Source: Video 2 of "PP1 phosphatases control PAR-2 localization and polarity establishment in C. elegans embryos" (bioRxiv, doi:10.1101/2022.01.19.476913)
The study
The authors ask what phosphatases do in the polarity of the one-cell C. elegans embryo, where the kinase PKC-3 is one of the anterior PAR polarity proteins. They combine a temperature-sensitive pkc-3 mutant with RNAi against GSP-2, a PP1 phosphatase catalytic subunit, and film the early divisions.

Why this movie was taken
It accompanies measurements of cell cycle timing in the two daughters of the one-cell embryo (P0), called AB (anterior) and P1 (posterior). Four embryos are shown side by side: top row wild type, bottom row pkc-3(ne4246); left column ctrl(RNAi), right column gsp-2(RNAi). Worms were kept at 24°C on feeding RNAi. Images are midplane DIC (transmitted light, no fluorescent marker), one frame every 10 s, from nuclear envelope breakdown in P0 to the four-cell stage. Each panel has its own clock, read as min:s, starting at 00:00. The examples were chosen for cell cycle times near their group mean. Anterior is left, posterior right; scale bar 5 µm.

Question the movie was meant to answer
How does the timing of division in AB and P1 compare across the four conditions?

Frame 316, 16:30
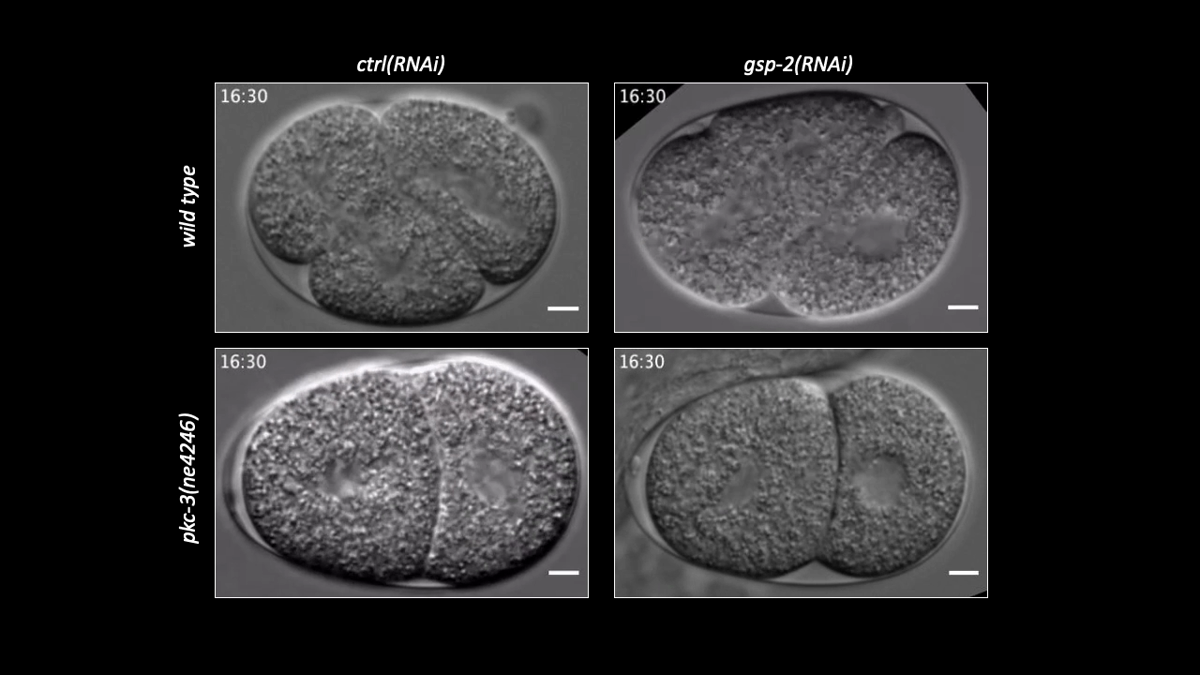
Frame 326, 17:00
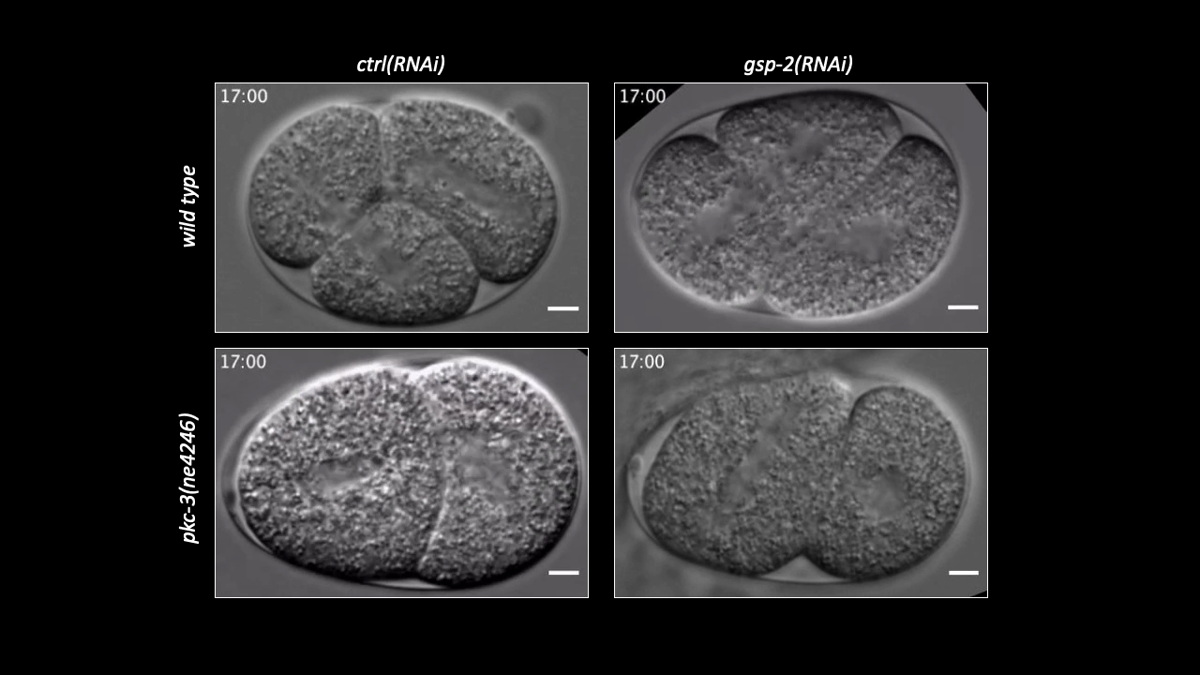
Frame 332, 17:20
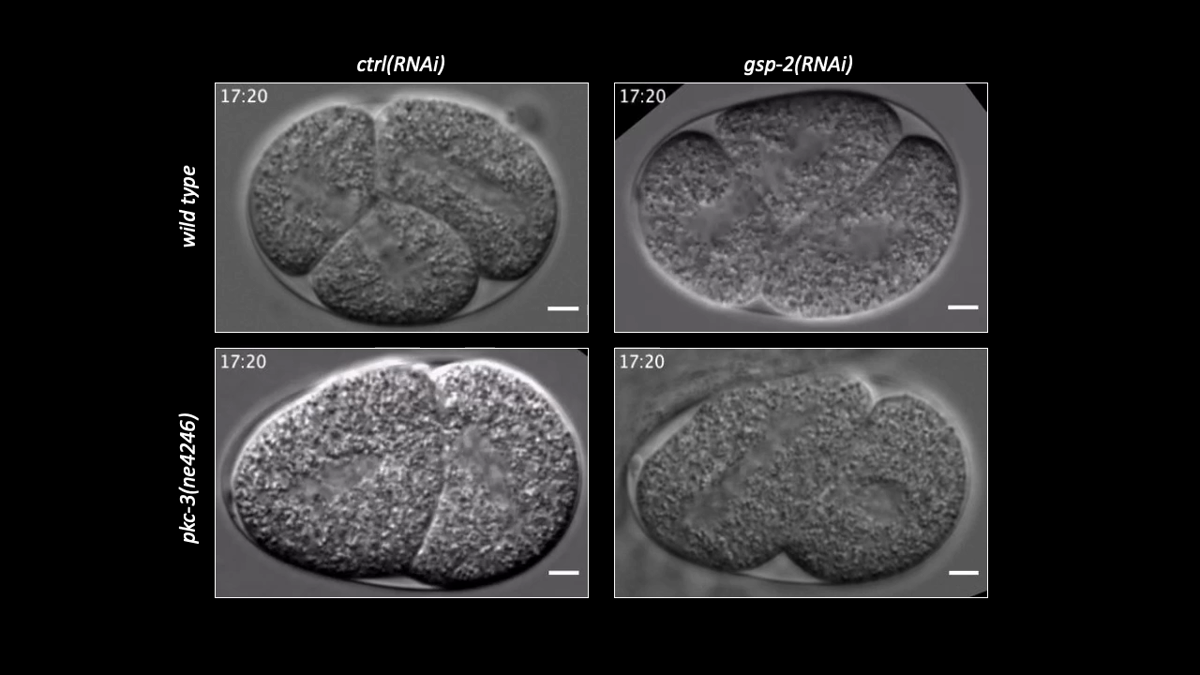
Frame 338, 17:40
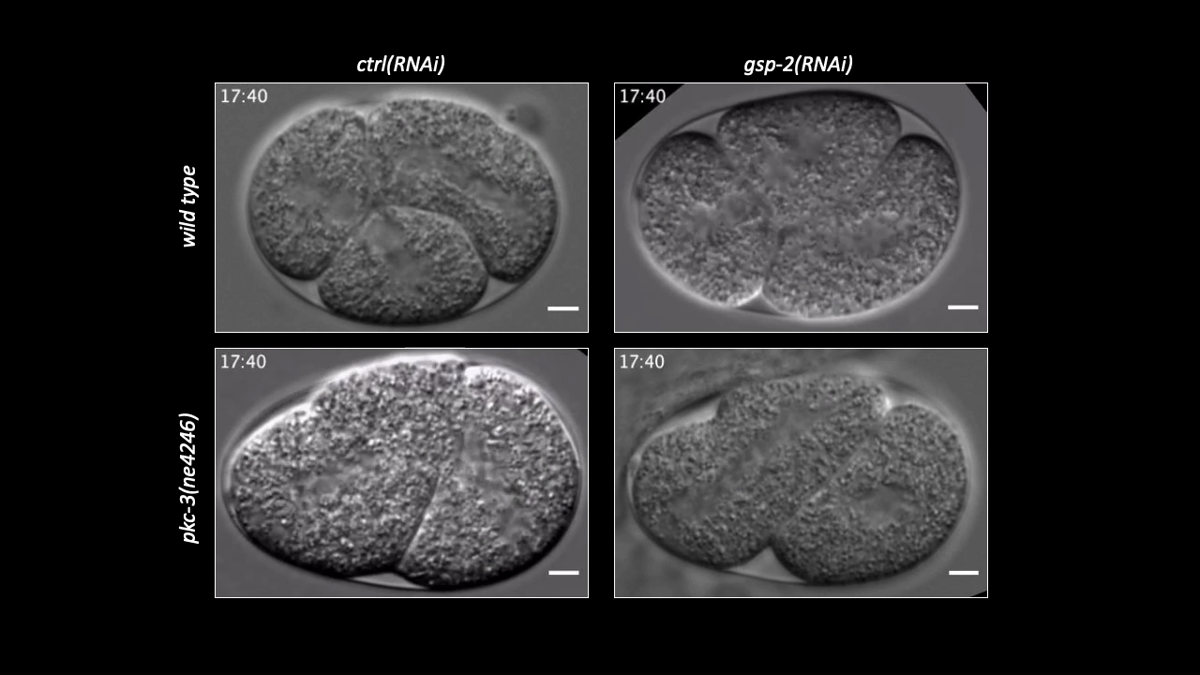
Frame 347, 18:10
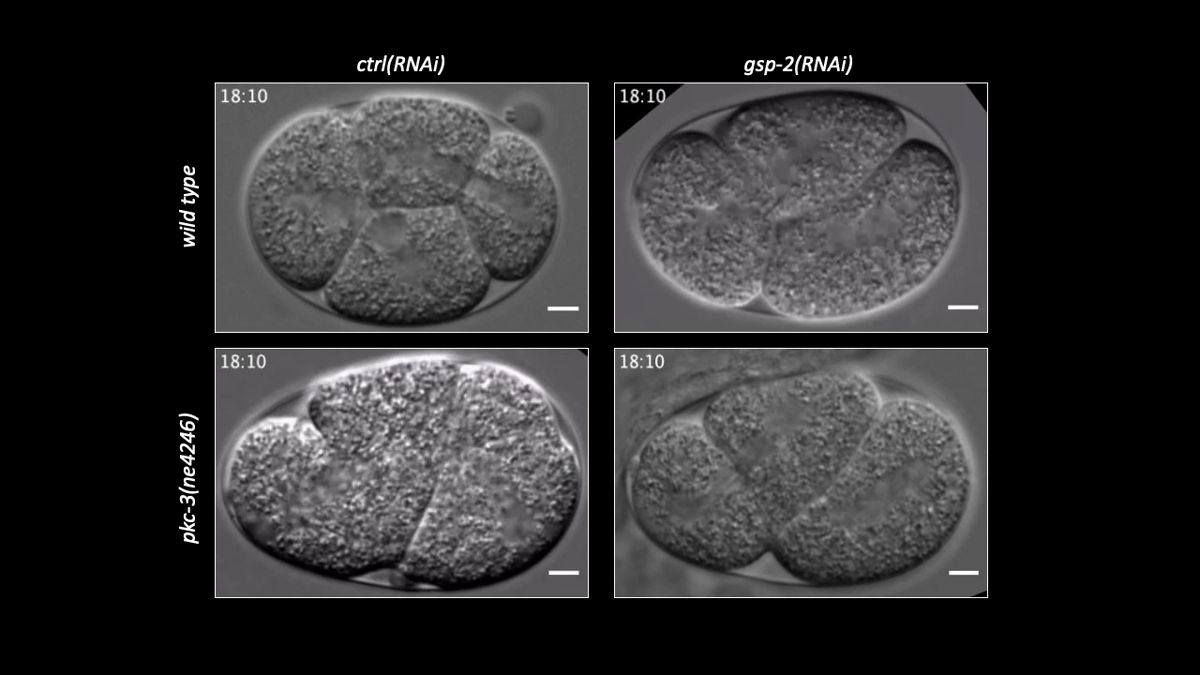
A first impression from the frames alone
Division axes look swapped: AB's spindle starts near axial while P1's spindle is transverse. At 17:00 AB's clear zone lies along the embryo's long axis, while P1's broad clear zone stretches beside the boundary. By 19:30 P1 holds two clearings across the long axis, and its furrow enters from the posterior pole, leaving its daughters side by side. Wild type does the reverse (AB transverse, P1 axial). Known anterior PAR loss tends to make both spindles axial, and par-2 loss makes both transverse, so an axial AB with a transverse P1 fits neither simple class. The double-depleted embryo instead has an oblique AB spindle and EMS ahead of P2. Crowding by the skewing AB could have turned P1's spindle, because the two cells divide almost simultaneously.

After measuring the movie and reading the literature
Division directions near-reversed in one polarity-mutant worm embryo
In the only pkc-3 mutant embryo that could be scored, the front cell starts dividing nearly along the embryo's length and ends oblique, while the back cell divides crosswise, roughly opposite to the normal pattern.

The claim rests on one pkc-3 mutant embryo (1 of 1), filmed in one plane without a spindle marker. The tests it needs, repeats in many embryos, 3D centrosome axes and an isolated P1, cannot be run on these data. The pkc-3 embryos of Videos 1 and 3 are filmed only to the early two-cell stage.

In a normal two-cell worm embryo the anterior cell, AB, divides across the long axis, while P1 turns its spindle onto it. The first reader saw the opposite here. I measured the direction of the granule-free zone around each spindle.

P1 is the clearer case. Its zone lies 116-140 degrees from the long axis from 16:20 and is strongly elongated at about 120 by 17:20-17:40. The furrow enters from the posterior pole, and hand-picked furrow, clearings and nuclei put the finished division at 80-100 degrees. Transverse P1 was seen in 2 of 6 embryos: this one and par-2(RAFA), where the paper reports failed rotation.

AB is weaker. At 17:00 its clear zone is near axial, but so are those of wild-type, par-2 control, RAFA and gsp-2(RNAi) AB cells before anaphase, so that frame proves nothing. At 17:20-17:30 the zone is long and still at 18-20 degrees, whereas in wild type, par-2 control and RAFA it has jumped to 93-106. In both gsp-2(RNAi) embryos, however, AB is oblique (55-62 at onset, later 39-49), so AB's angle varies without this defect. The mutant's AB ends at 42-49, like those embryos. The axes are not fully swapped.

The best explanation, lost orientation cues, is inferred. This allele puts PAR-2 on both poles in the tagged strain and removes the significant AB/P1 timing difference. One gsp-2-depleted mutant embryo has a near-axial P1 anaphase (12-30 degrees), which fits rescue but does not test it. Crowding by AB is weakly disfavoured, because P1's zone already lies across the embryo before AB elongates; that early zone is an imperfect marker. Focal tilt could change the angles.

Fig 1 uses this experiment for timing; Fig 4C shows orientation for par-2(RAFA) only; neither the searched text nor the supplement passages give pkc-3 angles. The nearest paper opened reports altered AB and P1 skew after par-6 RNAi. What is left as new is one pair of angles in one embryo. The classical par and pkc-3 papers could not be read and may already contain it.

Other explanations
1) Three-dimensional tilt: angles are projections of spindles partly out of plane. FOR: AB's zone is small before 17:20; the upper P1 daughter nucleus is faint or out of focus late. AGAINST: both zones are long in plane by 17:20-17:30 (ratio 3.2-3.7), and the P1 furrow is seen in plane. Untested without a stack. About 0.18.

2) Crowding: AB turns P1 (first reader). FOR: the cells divide nearly together and the boundary tilts as AB elongates. AGAINST, weakly: P1's zone lies at 114-127 deg at 16:20-16:30, before AB elongates at about 17:20, but an early zone is not a reliable axis marker, so this is not excluded. About 0.1.

3) A specific, reproducible near-reversal in pkc-3 mutants. FOR: the starting angles. AGAINST: AB ends oblique; P1 starts 60 deg off axis; 1 embryo. About 0.07.

4) Pre-anaphase clear zone misread as a spindle axis. Applies to the 17:00 frame alone (same look in wild type, par-2 control, RAFA and gsp-2(RNAi)); does not explain the elongated AB zone at 17:20-17:30 or P1's furrow. About 0.05.

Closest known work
Nearest paper opened: PMC7394549 (passages). par-6(RNAi), another anterior PAR loss, abolishes chiral flows and changes anaphase skew of AB and P1; lin-5 and gpr-1/2 RNAi misalign spindles in both cells while AB still skews (23 deg for lin-5). Same: altered second-division spindles after anterior PAR loss. Differs: not pkc-3, and no axial AB with transverse P1 in the passages read; its figures were not viewed. The AB skew seen here (about 20 to 45 deg) does not by itself fit its account of lost skew. Left as new: only the particular pair of angles in one pkc-3(ne4246) embryo.
PMC5053539 (passages): P1 rotation fails or is incomplete in 47.1% of lin-5[S659A,S662A] and 6.3% of wild-type embryos; not a PAR mutant.
PMC12714725 (passages): same lab and allele; AB size and PAR-2, no second-division orientation returned.
PMC7972452 (passages): equalised first division alters later division angles and AB skew; lin-5, not PAR.
PMC5062000 (passages): review, no matching case found.
Not readable: Kemphues 1988 and Cheng 1995 (cited in the source), Watts 1996 (par-6), Tabuse 1998 (pkc-3). From memory they describe variable second-division orientations; a lead only.

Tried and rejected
17:00 AB clear zone as a spindle axis: rejected, since wild-type, par-2 control, RAFA and gsp-2(RNAi) AB zones look similar before anaphase.
Full AB/P1 swap: rejected, AB ends at 42-49 deg.
Splicing or irregular repeats: rejected, regular 3-fold repeats.
Repeat in Videos 1 and 3: not possible, they end too early.
Literature searches did not return the classical par papers; one guessed id was not in the open collection.

